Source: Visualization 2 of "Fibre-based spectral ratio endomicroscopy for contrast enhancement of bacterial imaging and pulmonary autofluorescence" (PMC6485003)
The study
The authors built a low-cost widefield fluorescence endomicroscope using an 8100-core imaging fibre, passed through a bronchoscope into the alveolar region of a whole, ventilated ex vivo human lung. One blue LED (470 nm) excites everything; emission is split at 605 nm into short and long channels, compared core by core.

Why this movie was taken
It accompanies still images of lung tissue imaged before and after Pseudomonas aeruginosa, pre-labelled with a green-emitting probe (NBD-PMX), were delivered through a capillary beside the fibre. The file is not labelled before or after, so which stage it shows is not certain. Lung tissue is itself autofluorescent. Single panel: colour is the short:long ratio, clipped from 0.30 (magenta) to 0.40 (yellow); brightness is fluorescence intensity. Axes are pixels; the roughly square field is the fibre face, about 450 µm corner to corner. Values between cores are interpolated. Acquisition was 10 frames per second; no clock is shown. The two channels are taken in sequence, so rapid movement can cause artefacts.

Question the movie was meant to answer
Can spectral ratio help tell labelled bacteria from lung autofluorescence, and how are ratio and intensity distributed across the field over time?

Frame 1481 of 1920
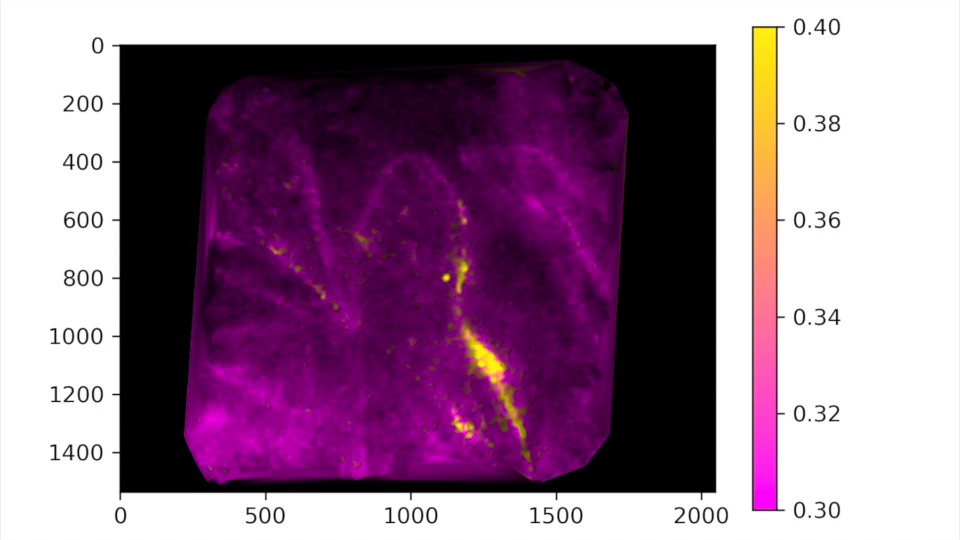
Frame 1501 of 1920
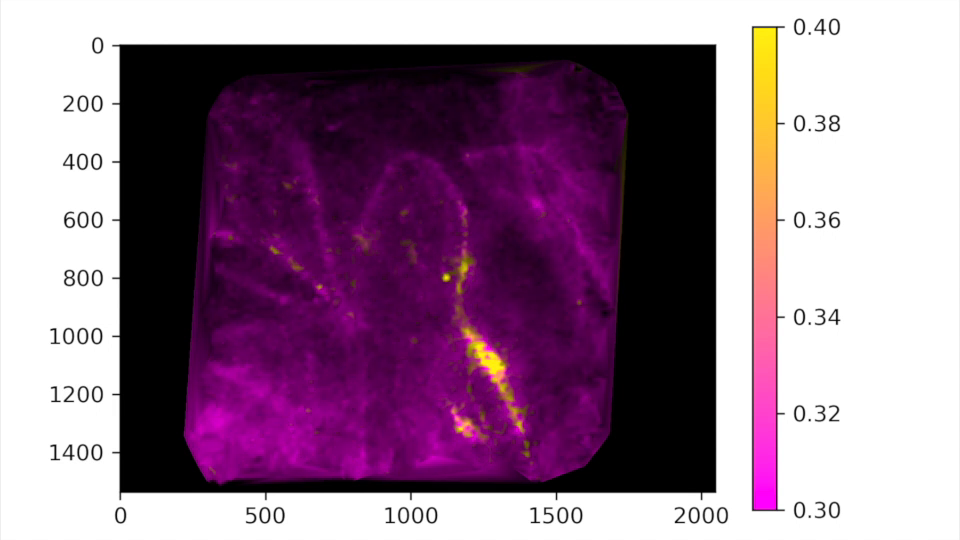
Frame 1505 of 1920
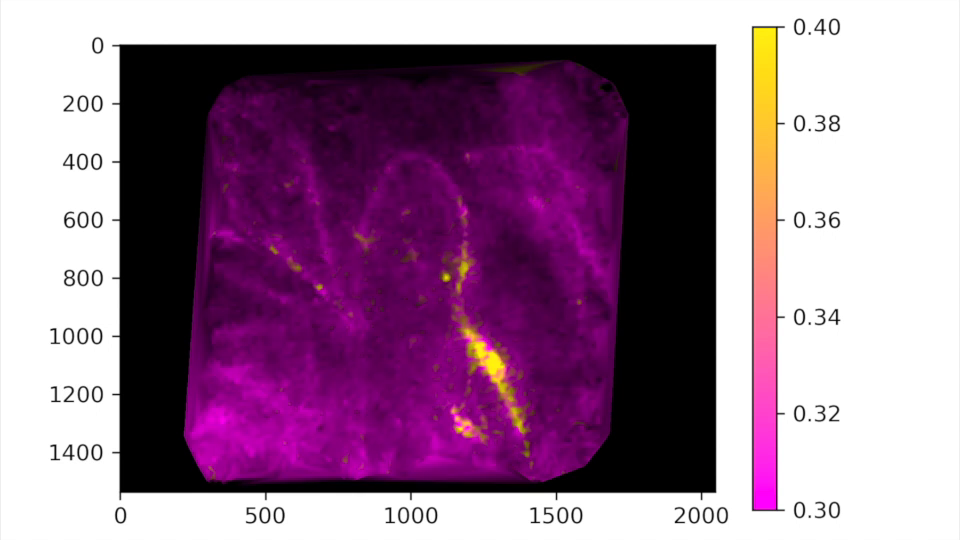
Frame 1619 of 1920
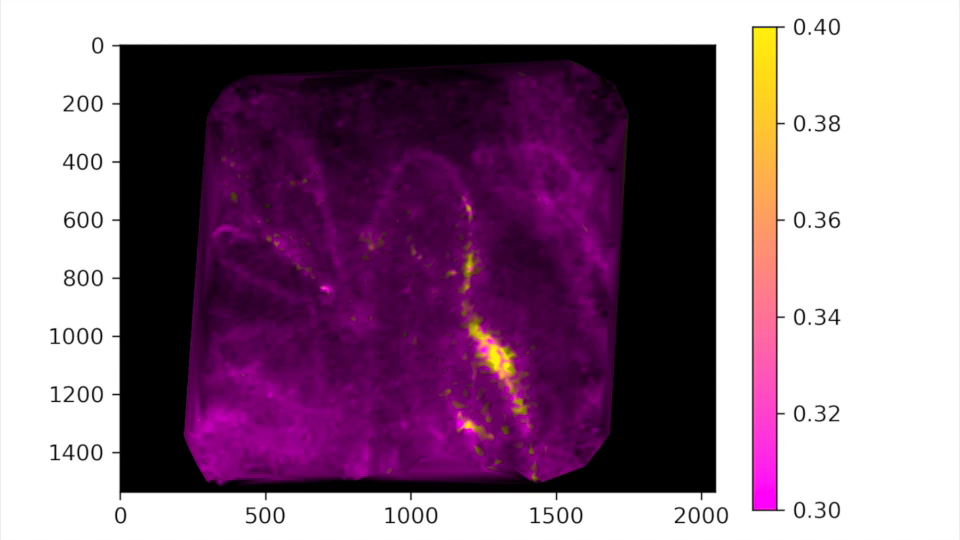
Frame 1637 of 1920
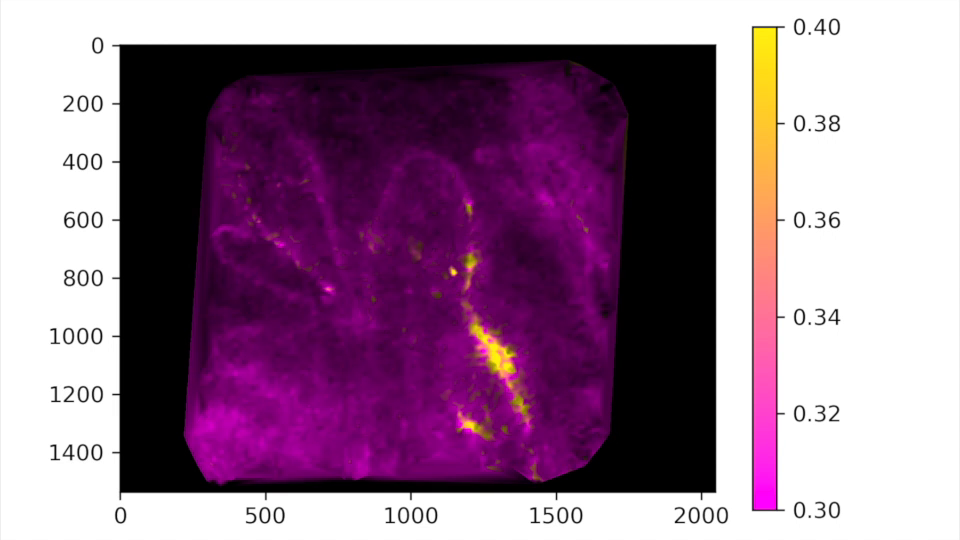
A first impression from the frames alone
Label-like signal fills one limb of an alveolar arch and leaves the other limb and nearby strands almost bare. Seen: a bright high-ratio streak, beaded above and spindle-shaped below, stays on one limb for about 6.5 s of slow creep, while most other strands stay at the low end of the scale. Established: surface tension draws liquid into alveolar corners, and NBD-PMX binds Gram-negative membranes. Inference: suspended Pseudomonas may have been drawn into a liquid-filled crease and packed there. The sharp contrast with low-ratio wall within a few micrometres argues against freely diffusing probe. Such creases could be a physical niche where bacteria collect before they actively adhere.

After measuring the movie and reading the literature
Bacteria-like signal coats one side of an arch
In one view of a ventilated human lung given labelled bacteria, a bacteria-like colour signal is much denser on the lower part of one side of an arch-shaped strand than on the other, and the original paper already shows this view and reads it as bacteria stuck to lung tissue.

First, what cannot be tested: there is one arch, no image of it before delivery, and no free-probe, bead or second-label control. Bacterial identity and the cause of the pattern therefore stay inferred.

The recording is post-delivery; the file's title cards say so. A high-ratio streak lies on the lower part of the right limb and in the spindle below. It exceeds the left limb in 50 of 50 registered frames: on average 55% of beaded-limb and 94% of spindle pixels pass 0.32, against 7.5% on the left limb. The same analysis finds no patch of 100 px or more in any of 97 still baseline frames, and one in 46 of 46 still frames here. The pattern lasts from first to last frames (r = 0.92).

The contrast is less clean than reported. The upper right limb is bare too. The left limb's foot is 22% high-ratio, with a patch in 49 of 50 frames, and another left strand carries dots. At matched brightness the limbs differ by 0.59 to 0.41 at the bright end. The borders fade over about 7-15 um, so the argument that sharp edges exclude free probe fails. The colour floor at 0.30 also hides weak label: the paper's auto-scaled map shows intermediate values around the arch.

Movement makes false patches, including in 3 moving baseline frames, but the streak remains after settling. Brightness alone does not produce it elsewhere in the field, although the spindle core is display-saturated. The streak drifts with nearby tissue but less far, about 8 against 10 px, so it is not fixed to the fibre; whether it is firmly attached is not shown.

The most likely account is patchy labelled bacteria resting on an alveolar strand. A liquid-filled crease is one untested cause; the injected stream, mucus, local stickiness or smearing by the fibre are others. The streak is present when the field appears, so its formation was not seen.

The paper plots this very field in Fig 6 row 5 and says bacteria 'may adhere to the alveolar tissue itself'. The niche idea has a controlled precedent for S. aureus in mouse alveoli. What remains is the uneven coating of one arch, in 1 of 3 delivered recordings, unexplained. I score it low.

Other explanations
1) Free probe or labelled debris bound to tissue or mucus: about 15%. No free-probe control. The first reader's sharp-edge argument does not hold: borders spread over 7-15 um, partly optical spread and interpolation. The Fig 6 row 5 histogram peaks near 0.26, above baseline rows near 0.13, 0.22, 0.14 (by eye), and its auto-scaled ratio map shows intermediate values around much of the arch, so weak label below the 0.30 floor is possible. Against: the paper says the probe is silent until membrane insertion and does not label mammalian cells. 
2) Native spectrum of a fibre, cell or mucus: about 10%. Baseline strands do have a raised ratio but near 0.2; 0 of 97 still baseline frames have a patch above 0.32. Baseline is other sites, not this arch. 
3) Channel-timing artefact: under 2% for the settled period, though motion correlates 0.76 with high-ratio area across the segment and 3 moving baseline frames make patches. 
4) Brightness effect or camera saturation: about 3% for the whole streak. Display-bright tissue elsewhere stays low (150-180: 47% v 0.8% and 0.4%), and only 0.04% of beaded-limb pixels are display-saturated. Within each limb, however, ratio rises with brightness, as mixing of label and tissue light would also give. Spindle core is display-saturated and raw counts are absent.

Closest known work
Nearest: PMC6485003 (source, opened in full): same field, same reading of bacteria on tissue; left over as new is only the uneven limbs. Nearest for the niche idea: PMC10541650 (opened by keyword): in live mouse lungs dextran pools at alveolar niches where septa converge and S. aureus forms microaggregates there, small clusters on flat wall; washout clears them in buffer-treated alveoli. Same: geometry collects liquid and bacteria. Differs: mouse, S. aureus, confocal, with controls. Also opened by keyword: PMC5755507 (labelled S. aureus as blinking dots on human lung tissue), PMC6557859 (NBD probe; speckles and 'distinct and intense colonies' in CF lungs), PMC7485201 (S. aureus in human alveoli, similar fibre), PMC6363193 (labelled E. coli by lifetime). Left as new: one unreplicated example of uneven deposition with labelled P. aeruginosa in human lung, cause untested.

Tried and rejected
Rejected for the settled period: channel-timing artefact, brightness alone, fibre-fixed defect, single-frame noise. Withdrawn from my first draft: that edges are sharp and that the left limb as a whole is nearly bare. Also narrowed: 'moves with the tissue' to 'drifts with it, but less far'. Row 6 had no frames under the stillness limit, so it is not a still-frame comparison. Not possible: ratios outside 0.30-0.40, raw saturation, depth, liquid, how the streak formed. Frame tripling was checked only in Visualization 1, so 6.5 s is inferred. Searches in open papers only.

